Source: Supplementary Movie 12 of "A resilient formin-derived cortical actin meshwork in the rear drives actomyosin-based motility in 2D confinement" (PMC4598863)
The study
The authors work with Dictyostelium discoideum amoebae and ask what the formin ForA, an actin assembly factor, does in the cell cortex and in migration, comparing wild-type and mutant cells moving freely on glass or squeezed under a thin sheet of agar (2D confinement).

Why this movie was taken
It is the wild-type control for a comparison with cells lacking ForA. A wild-type-derived (AX2) cell expressing the myosin II heavy chain fused to GFP is filmed live in buffer on a glass-bottom dish, compressed under agar. Left panel: GFP-myosin II fluorescence (green, confocal, 488 nm laser). Right panel: the same field in pseudo-phase contrast, showing the cell outline and interior. The printed clock is min:s and runs from 00:00 to 15:13 over 91 frames, about 10 s apart on average. Scale bar 10 µm.

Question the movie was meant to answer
Where is myosin II in a wild-type cell under compression, and how do its distribution, the cell's outline and the cell's position change over time?

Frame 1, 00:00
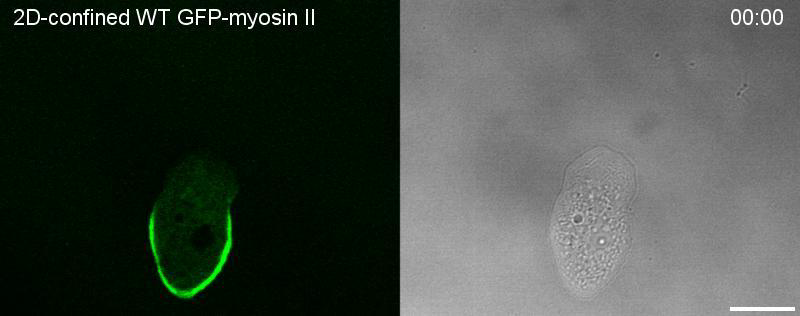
This wild-type Dictyostelium amoeba is already polarised under the agar, with myosin II concentrated in the cortex of one half only. GFP-myosin II lines the presumed rear and both flanks as a continuous U, strongest around the rear pole, and ends partway along each side. Beyond those ends lies a broad, rounded protrusion with only faint, diffuse cytosolic signal and no myosin rim. Its margin is clear, while vesicles and granules pack the body behind it. The two round areas that exclude GFP are organelles: the smaller matches a vacuole in the transmitted-light view, and the larger is probably the nucleus or another vacuole.

In Dictyostelium generally, myosin II assembles into bipolar filaments that pull on cortical actin, stiffening the sides and rear and raising internal pressure. The front advances by actin polymerisation or by blebbing, where membrane is pushed off a weak cortex; compression is known to recruit myosin II to the cortex and favour blebs. ForA is a candidate for building the actin this rear cortex needs to withstand that load, and this cell, which has ForA, sets the reference.

The slight shoulder where the myosin band ends on one flank suggests a softer front bulging beyond a contracted body, but one frame cannot show motion or distinguish bleb from actin-driven protrusion.

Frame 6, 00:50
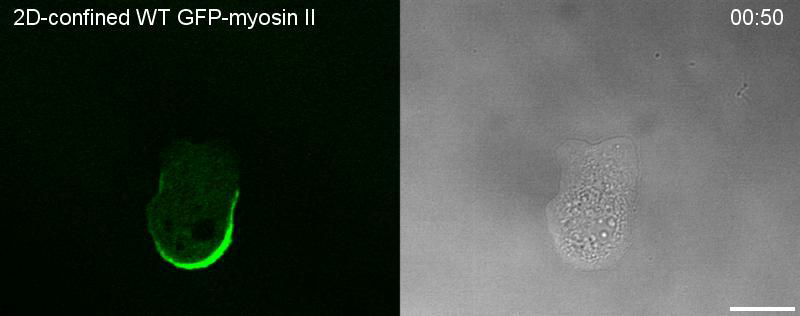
The cell is hauling in its rear faster than its front advances, confirming that the myosin-rich pole is the back. That pole moves forward about 4 µm in 50 s while the leading edge gains only about 1 µm, so the cell shortens and its tapered tail rounds up. The myosin II band thickens at the rear, probably contracting the cortex and driving cytoplasm forward; granules now reach well into the formerly clear front, which has split into two myosin-free lobes.

The U has also become lopsided. Myosin fades from one flank, which bulges slightly, perhaps because its cortex is less tense. On the opposite flank it extends forward along the base of the protrusion, and from about 00:30 a separate patch forms on the fading side's front shoulder. Cortex behind the advancing front thus acquires myosin within tens of seconds.

The front changes gradually, which suggests actin-driven protrusion, since in other Dictyostelium work blebs expand abruptly and pseudopods steadily [PMC7007555]. Actin is not labelled here, so the short-lived actin scar of a bleb would not show, and 10 s sampling could miss brief blebs.

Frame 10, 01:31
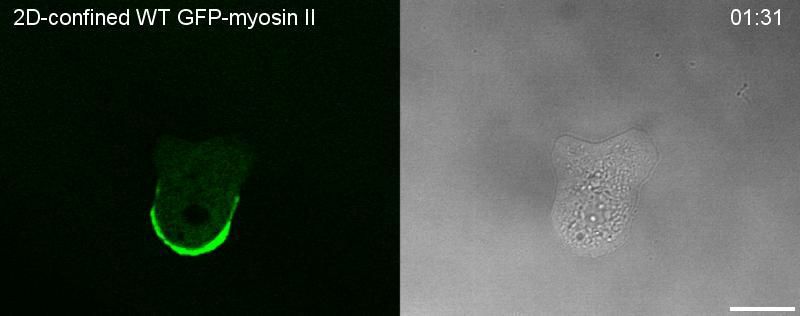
The cell restores myosin II to its slack flank, making the rear U nearly symmetrical again. A thin rim appears over the bulge by 01:00, brightens by 01:11 and becomes a thick band by 01:31, while the bulge flattens into the body's contour. Myosin returning before the bulge flattens suggests that new contractile filaments pulled that cortex in. In other Dictyostelium experiments, stretched cortex recruits myosin II, so bulging may itself have triggered the repair; shifting filament turnover could do the same. The earlier shoulder patch is now continuous with the band.

The rear pole advances about another 2 µm, more slowly than before, and the leading edge gains roughly 1 µm. Instead, the front spreads sideways, mainly as one lobe widens by about 3 µm and granules enter it. Both lobes remain myosin-poor. Squeezing from the rear probably helps fill this softer front, but its gradual spreading still fits actin-driven extension. The large GFP-excluding organelle shifts toward the midline, consistent with cytoplasm rearranging as the body contracts.

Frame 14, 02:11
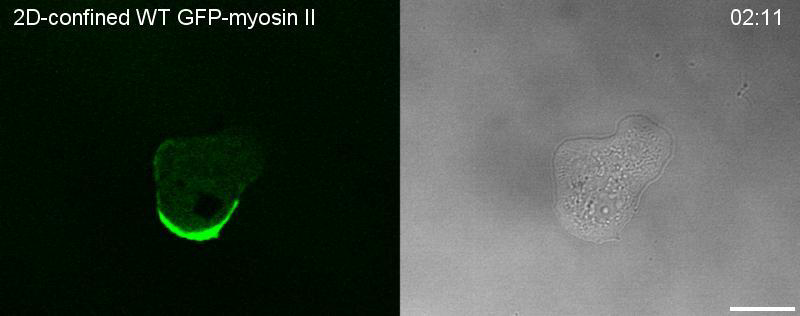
The cell is resolving its split front: the broader lobe keeps advancing while the other stalls and takes on the myosin-lined cortex of a flank. The winning lobe extends obliquely by about 3 µm, stays free of a myosin rim and fills with granules, so the cell begins to turn. The losing lobe has already stopped advancing when a faint myosin II rim appears on its shoulder at about 01:51. By 02:11 that rim runs from its tip back to the rear band, and the lobe's edge has drawn back slightly. This order suggests myosin II follows loss of protrusion, then probably stiffens that side against renewed extension.

The rear pole advances about 2.5 µm, roughly matching the winning lobe, so contraction and protrusion are now better balanced. A small pointed corner at the rear may mark a lingering attachment. The large GFP-excluding organelle moves past the midline toward the winning lobe's side, consistent with cytoplasm being redirected there.

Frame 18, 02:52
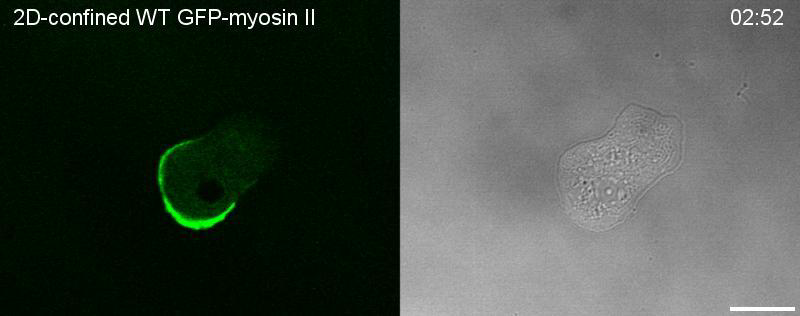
The cell completes its turn by turning the losing lobe into flank and back, leaving one front that faces obliquely away from the myosin-rich cortex. On the old lobe, the GFP-myosin II rim spreads across the former leading edge to the notch by 02:22, then brightens through 02:52 as its corner rounds off and draws back by about 1–2 µm. Myosin was already there before most of this retraction, which supports contraction of that cortex, although actin disassembly or loss of adhesion could contribute.

The winning lobe advances roughly 2 µm, stays myosin-poor and becomes blunt and angular. Its gradual advance still favours actin-driven extension, probably helped by cytoplasm displaced from the shrinking side. Along the opposite flank, the strong band still ends near the lobe's base, with only a faint rim beyond it.

The rear moves in about 1.5 µm, and its pointed corner shrinks until it is smooth by 02:52, consistent with release of the suspected attachment.

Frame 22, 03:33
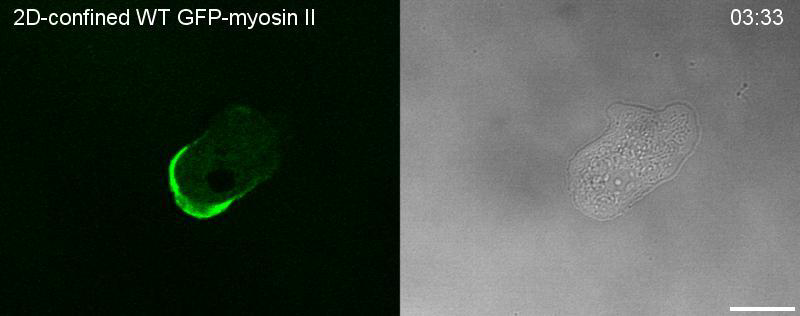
The cell now moves along its new axis while its front splits again. The leading edge separates into two lobes by about 03:12, and the notch deepens through 03:33. One lobe pushes onward by about 2 µm and fills with granules. The other spreads sideways, staying thin and clear, with almost no GFP signal. Its gradual growth again favours actin-driven extension, although no actin marker is present to confirm it.

The rear advances about 2 µm, keeping pace with the front. Its myosin II band broadens inward into a thick crescent, while signal on the old lobe's side falls to a faint trace along the front half. The cell probably compacts its rear cortex as the perimeter there shrinks, though a sloping rear cortex in the confocal section could also look thicker.

On the opposite flank, the faint myosin rim extends forward as the step at the band's end flattens, so newly formed flank again acquires myosin behind the advancing front. A weak arc near the notch by 03:33 could be early cortical myosin, but is barely above cytosol.

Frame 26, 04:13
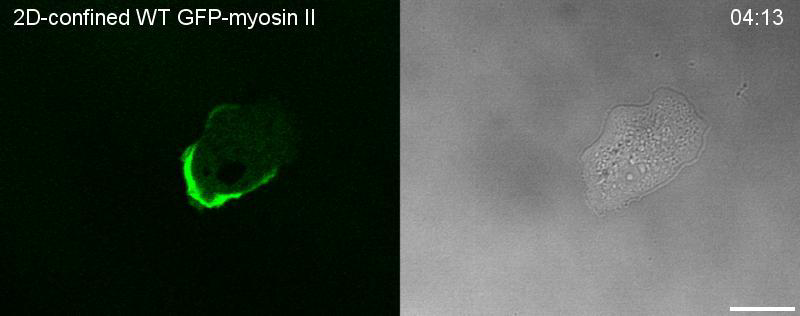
The cell resolves this second split as it did the first: one lobe leads while the sideways lobe stalls and gains a myosin II cortex. The leading lobe pushes on by about 2-3 µm on its notch side, makes the notch shallower and carries granules forward without any rim. The stalled lobe's faint arc, now confirmed as cortical myosin, spreads from beside the notch over the tip by 04:03 and brightens into a curved cap by 04:13. It begins apart from the rear band, which suggests local filament assembly rather than myosin sliding forward from the rear. The lobe has barely retracted yet.

On the opposite flank, the once-faint rim brightens and now reaches the front corner. The rear advances about 1.5–2 µm and becomes angular. Faint GFP appears outside the bright band at the rear corner and beside its end on the stalled lobe's flank, possibly trailing membrane folds or small blebs lifted off contracting cortex; 10 s sampling cannot separate these.

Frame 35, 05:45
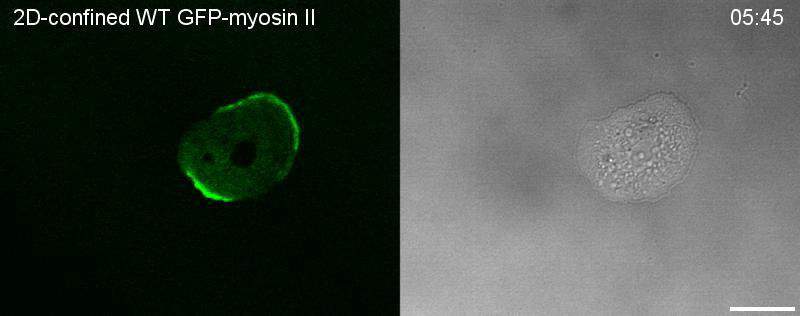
The cell stops and loses its front-rear polarity: the lobe that seemed to have won the second split also stalls and gains a myosin II cortex, while the old rear loses much of its own. The lobe's tip pushes on about 1.5 µm until 04:34–04:44, and a faint rim appears along one side by 04:44. The cell's centre is nearly still at about 04:54–05:04. The tip then draws back about 1 µm while still bare, before the rim crosses it by 05:14–05:24; by 05:45 the rim is a bright cap and the tip has retracted about 2 µm. Here myosin on the tip follows the start of retraction, although the rim on the lobe's side could already have been pulling.

Meanwhile, the rear band shrinks to a short arc, and the once-strong flank fades from about 04:44, going bare by 05:14 and yielding outward by nearly 1 µm. Cytosolic GFP rises by about a third between 04:54 and 05:45, which suggests that myosin filaments disassemble there and return subunits to a shared pool. The projected area stays nearly constant, so no overall change in spreading accounts for it, though local thickening could contribute.

With myosin at opposite ends, the cell rounds up. Between the bands, beside the old rear, myosin-free cortex bulges outward by about 2 µm from 05:04. Probably this is soft cortex yielding to pressure or starting a new front; it is too early to tell which.

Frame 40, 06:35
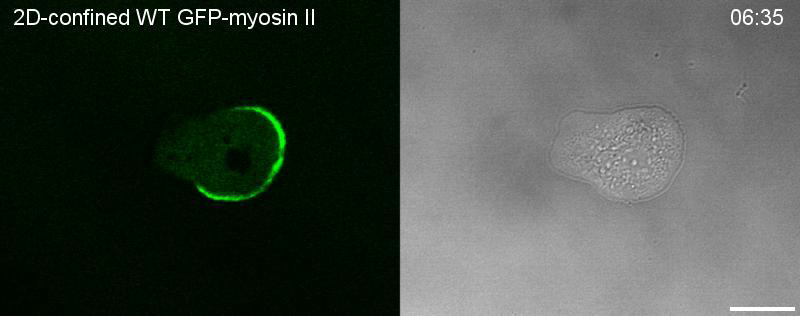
The cell re-establishes polarity about 140° away from its earlier heading: the myosin-free bulge beside the old rear becomes the new front, and the former front becomes the new rear. The bulge extends about 4 µm in 50 s, first as a clear lobe and then filling with granules. Its steady advance favours actin-driven extension, probably aided by pressure from behind. The other bare stretch, where the once-strong flank had faded, regains a rim instead of protruding.

Myosin II first retreats from cortex next to the new lobe, leaving the old rear as a short arc at its base by 06:05. Signal then spreads along the bare cortex between this arc and the former front, joining them by 06:25 into a U that brightens through 06:35. The new rear draws in about 2 µm. Cytosolic GFP peaks at about 06:05, when cortical myosin is lowest, and falls by nearly a fifth as the U forms. That inverse relation, at nearly constant projected area, supports exchange with a shared subunit pool.

The small vacuole near the new front disappears from both views by 06:15; it may have emptied, like a contractile vacuole, or left the focal plane.

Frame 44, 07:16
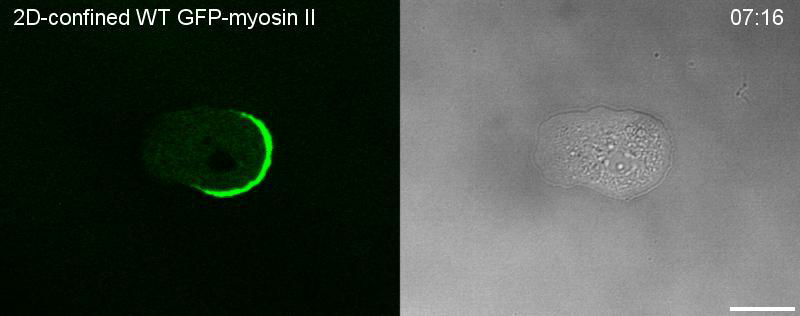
The cell consolidates its new polarity: myosin II tightens into a thicker, more even rear crescent while the front broadens. The rear and leading edge each advance about 2 µm, so contraction and protrusion are roughly balanced. The weak stretch between the old arc and the new rear fills in by 06:56, and the band then brightens as the rear draws in. Its ends stay nearly fixed relative to the glass, so the band shortens as the rear approaches them. This fits compaction of contracting cortex, possibly with added filament assembly.

The front lobe widens almost to the width of the body, flattening the notch at its base, and granules fill it. Along the flank with the shorter arm of myosin, cortex beyond the band's end bulges into low bumps from about 06:56, probably softer cortex yielding to pressure or extending weakly. At the opposite flank, a faint rim runs past the band's end by 07:06, again placing new myosin behind the front rather than at its edge.

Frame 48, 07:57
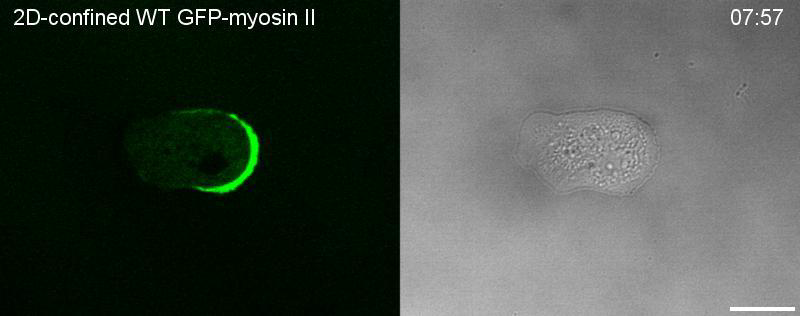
The cell keeps moving along its new axis and repairs the soft, bumpy flank by extending myosin II over it. A faint GFP rim appears over the bumps by 07:26, runs further along that flank by 07:36 and is a thin, nearly continuous line by 07:57, as the bumps flatten into a smooth side. It forms ahead of the thick band, whose end stays almost fixed relative to the glass, so local filament assembly is more likely than forward sliding. As with the bulge repaired at 01:00–01:31, yielding cortex may recruit the myosin that then restrains it.

The leading edge gains about 3 µm and the rear about 2 µm, so the cell lengthens slightly. The front stays myosin-free, with a clear zone ahead of the granules, and its steady advance again favours actin-driven extension. It also flares toward the opposite flank, leaving a shallow waist ahead of the thick band. No distinct rim has developed there, so the faint signal noted at 07:06 did not mature.

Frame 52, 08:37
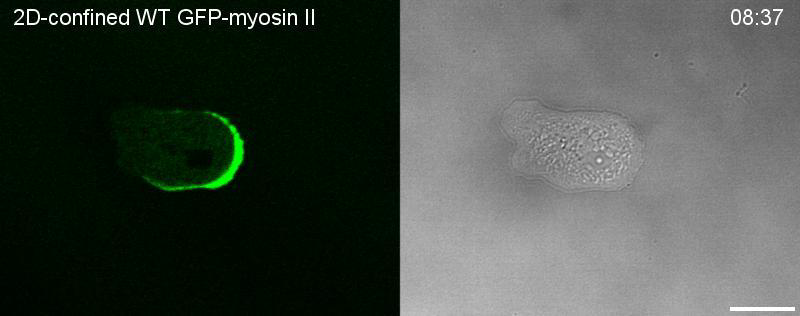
The cell turns its flared side into contractile flank while its front splits again and extends mainly on the other side. Myosin II first appears as a faint rim on the flare's front-facing shoulder at 08:07, apart from the rear band. The rim brightens by 08:17, joins the band across the waist by 08:27 and is a continuous bright line by 08:37, as the waist straightens. This again favours local filament assembly over forward sliding, in cortex that is no longer spreading outward.

On the repaired flank, by contrast, the thin myosin line fades to broken traces. Next to that weakened cortex, a lobe appears by 08:07 and pushes obliquely forward by about 2–3 µm, mostly clear and without a rim. A notch separates it from a smaller lobe beside the new flank. Uneven restraint by myosin may bias extension to this side, though local actin assembly could lead instead.

The rear advances about 2.5 µm, keeping pace with the leading lobe, and its crescent stays thick.

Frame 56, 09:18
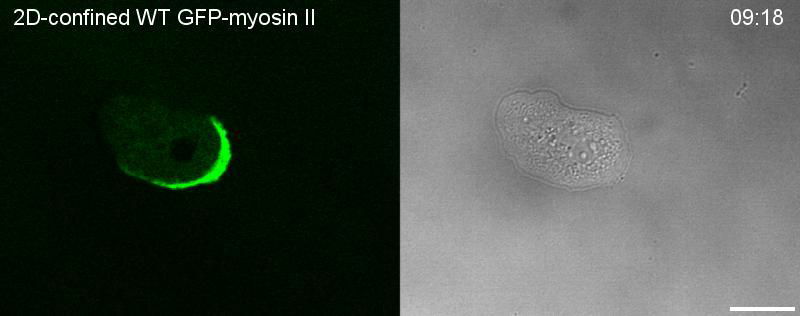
The cell resolves this split as it did the earlier ones: the lobe beside weakened cortex becomes the front, while the smaller lobe is captured into the contractile flank. The small lobe has already stopped advancing by 08:37. It gets a faint GFP-myosin II rim at its tip by 08:47, which brightens by 08:57 and links to the rear band by 09:08, as the notch fills in and the lobe merges into a smooth side. By 09:18 the tip's rim has faded, although a thin line still runs back along the flank. Because the rim comes after the stall, this transient myosin more likely follows lost protrusion than stops it, though it may help prevent the lobe restarting.

On the opposite flank the last myosin traces vanish by 08:57. The winning lobe moves obliquely by about 1.5–2 µm, widens along that bare side with a new bump from 09:08, and fills with granules. This fits actin-driven extension into less restrained cortex.

The rear advances nearly 2 µm toward the almost stationary band end on the bare side, leaving a shorter, lopsided crescent.

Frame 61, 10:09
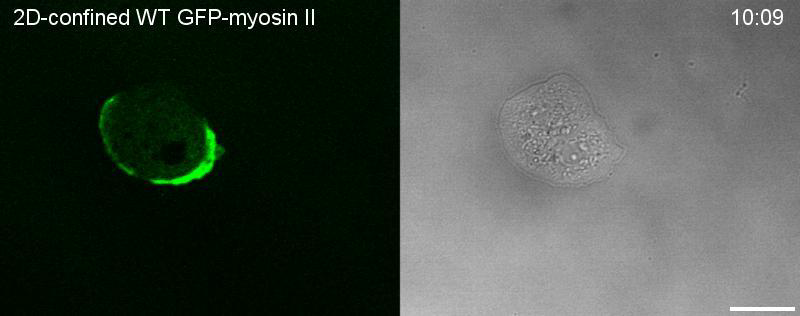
The cell turns again, by roughly 60°: the lobe that won the last split stalls and becomes contractile flank, while bare cortex beside it becomes the front. The old leading edge has already stopped when a faint GFP-myosin II rim appears at its outer corner by about 09:38. By 09:58 the rim lines that face back toward the flank, and only then does the edge draw in, by less than 1 µm. Myosin again follows stalling and precedes retraction. The rim ends where the new lobe begins; that lobe stays myosin-poor, fills with granules and advances about 3–4 µm, fastest near the end. Its growth still fits actin-driven extension, probably directed by the spreading restraint. The cell's centre slows to about 1 µm/min as the turn begins.

The rear myosin band moves in about 2 µm, but a pointed corner outside it barely moves relative to the glass and holds only faint GFP by 10:09. That suggests a tethered membrane tip left behind as the cortex contracts, though a small bleb remains possible.

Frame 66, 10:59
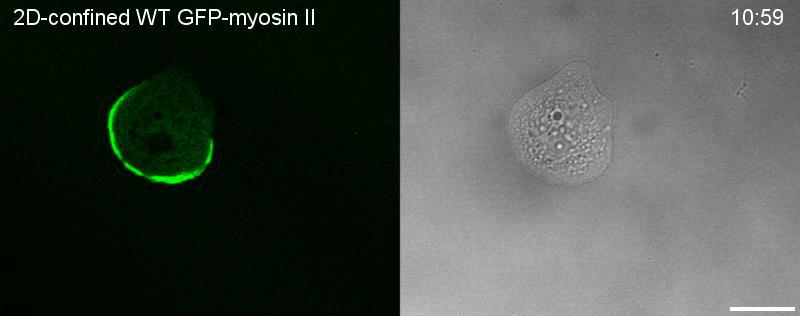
The cell completes its turn by moving its contractile rear around the perimeter, rounding up almost to a circle and barely moving as it does so. Myosin II on the former front thickens into a continuous band, runs about 4–5 µm forward onto the new front's shoulder, mostly by 10:39, and nearly closes the gap to the old rear. The old rear crescent meanwhile thins and shortens, and cytosolic GFP rises by about a fifth, consistent with filaments exchanging through the cytosolic pool. The new flank draws in about 1.5 µm, faster after its band has brightened, which again fits contraction following assembly.

The pointed corner becomes outlined by GFP-myosin II at 10:19, collapses onto the inner band at 10:29 and is smooth by 10:39. Reassembled cortex probably pulled it in; this suits a small healing bleb at least as well as the tethered tip suggested earlier, though release of adhesion could contribute.

The myosin-free front advances obliquely about 3 µm and narrows. Bare cortex ahead of the shortened rear band fills its hollow and bulges to a step at the band's end, as expected where restraint weakens.

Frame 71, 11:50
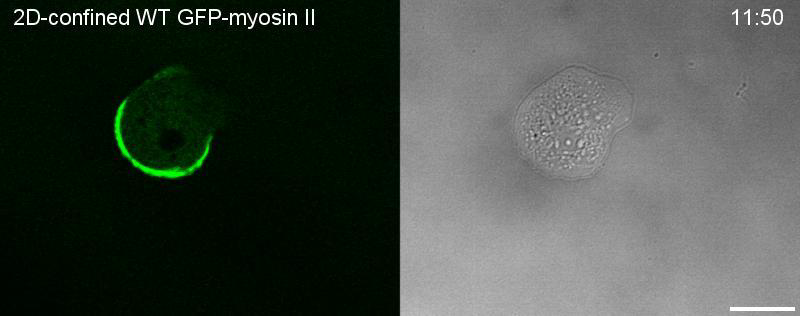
The cell turns again: the narrow tip that was leading stalls and starts to become flank, while the bare, bulging cortex beside the shorter end of the myosin band becomes the new front. This supports the idea that weakly restrained cortex is where the next protrusion starts. The bulge grows throughout by about 3 µm, and from about 11:20 it stands out as a lobe with a clear margin, no myosin rim and a notch at its base where the band ends. It advances steadily, by roughly 1 µm or less in each 10 s, which favours actin-driven extension over a single bleb.

The old tip stops advancing by 11:20. A trace of GFP-myosin II is already detectable over it at 11:30, as it blunts, and becomes a distinct arc at 11:40 that brightens by 11:50. Myosin therefore follows the loss of protrusion, but whether it helps start the rounding cannot be resolved. A faint rim separates the arc from the main band, again favouring local assembly.

The rear draws in only about 1 µm, while its band becomes thicker and more even. The dark-rimmed vacuole vanishes from both views by 11:09, perhaps discharging or leaving focus.

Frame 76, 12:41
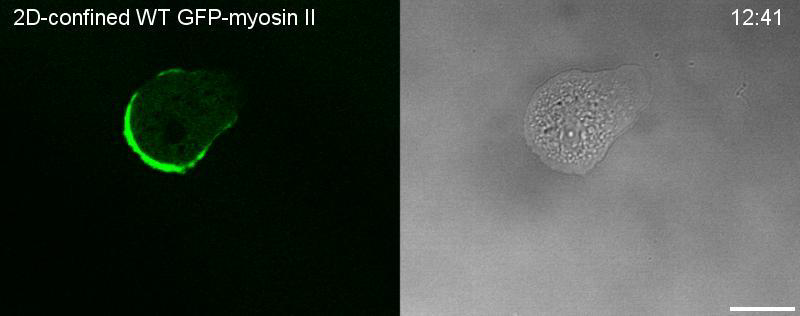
The cell commits to its new axis: the lobe beside the shorter end of the myosin band becomes a single narrow front, and both its sides are now bordered by myosin II. The lobe extends obliquely by about 3 µm, mostly after 12:20. Its tip stays rimless and largely clear of granules, fitting actin-driven extension, although its faster late growth leaves room for a bleb contribution.

On the lobe's inner side, GFP-myosin II moves past the old notch as a thin line by 12:31 and nears the lobe's front corner by 12:41, while the notch opens into a smooth, almost straight flank. The thicker band behind it thins and becomes patchy, so filaments are probably redistributing forward by local turnover. On the other side, the arc over the old tip sharpens but stays short and poorly joined to the main band, and that tip draws back less than 1 µm.

The rear moves in about 1.5–2 µm. Its crescent stays thick, but its outer edge becomes scalloped and a blunt corner forms by 12:41, probably membrane folding or lingering attachment as the cortex shrinks.

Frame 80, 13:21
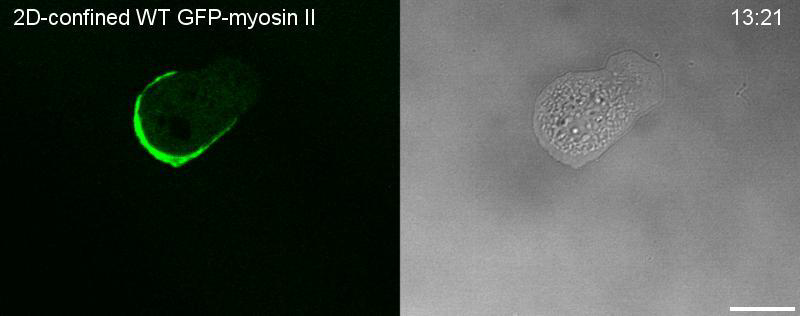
The cell joins its separate patches of contractile cortex into one continuous rear U, while the single front keeps advancing. GFP-myosin II first links the old tip's arc to the main band: faint signal crosses the gap by 13:01 and forms a clear line by 13:21. Along the opposite flank, patches merge into a smooth line whose front end stays almost fixed relative to the glass. This gap-filling again suggests local filament assembly along cortex that is no longer protruding.

At the rear corner, the frayed junction between crescent and flank fills with myosin by 13:11. The corner persists but moves with the cell, making a fixed adhesion less likely; converging contractile sides probably maintain it.

The rear draws in about 1.5 µm and the front gains about 2 µm, so the two are nearly balanced. The rimless lobe also widens toward the old tip, leaving a notch ahead of the myosin arc's end. Its gradual spreading fits actin-driven extension, with cortex between notch and arc still bare.

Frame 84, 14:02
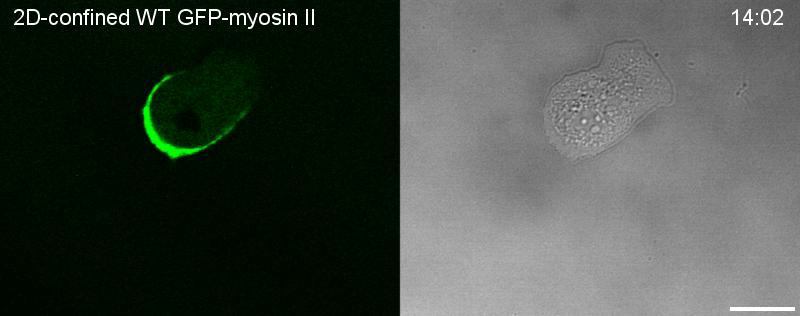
The cell keeps its single front and moves steadily forward, building contractile flank behind a broadening leading edge. The rear draws in about 1.3 µm and the front gains nearly 2 µm, becoming blunt and square-cornered. Granules pour into it while it stays rimless, so even, gradual actin-driven extension again fits best, with rear contraction probably helping to move cytoplasm.

On the flank opposite the old tip, faint GFP-myosin II appears about 2 µm ahead of the earlier end by 13:32 and sharpens by 13:52, while the line behind it thins. On the old-tip side, the arc's end recedes about 1 µm, and only a trace points toward the notch by 14:02. This suggests the notch region is still weakly restrained. At the rear corner, the band fills into a solid point that travels with the cell, supporting convergence of contracting sides over adhesion.

Two vacuoles that exclude GFP become distinct by 13:42 and vanish from both views between 13:52 and 14:02. They may have discharged, as contractile vacuoles do, or left focus.

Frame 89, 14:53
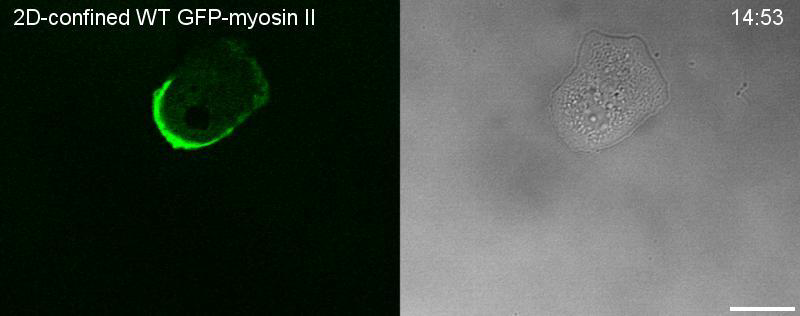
The cell begins another turn: it converts the leading face it had been advancing into flank, while bare cortex on the notch side becomes the new front. The old leading corner gains a little by 14:12 and then stalls. GFP-myosin II is barely detectable there at 14:22, becomes a patchy arc by 14:32, and by 14:53 lines most of that face and nearly joins the opposite flank's line. The corner draws back about 1 µm only after 14:32, so myosin again follows stalling and precedes retraction. Its appearance far from the rear crescent again favours local filament assembly.

Meanwhile, the rimless lobe pushes obliquely by about 2–3 µm on the side where the band ends, and granules follow. This supports the earlier suggestion that the notch region was weakly restrained, though local actin assembly probably drives the extension.

The rear draws in about 1.5 µm, and its travelling point flattens by 14:53. Faint GFP outlines a small bump outside the band near the old tip from 14:43, either a membrane fold or a small bleb.

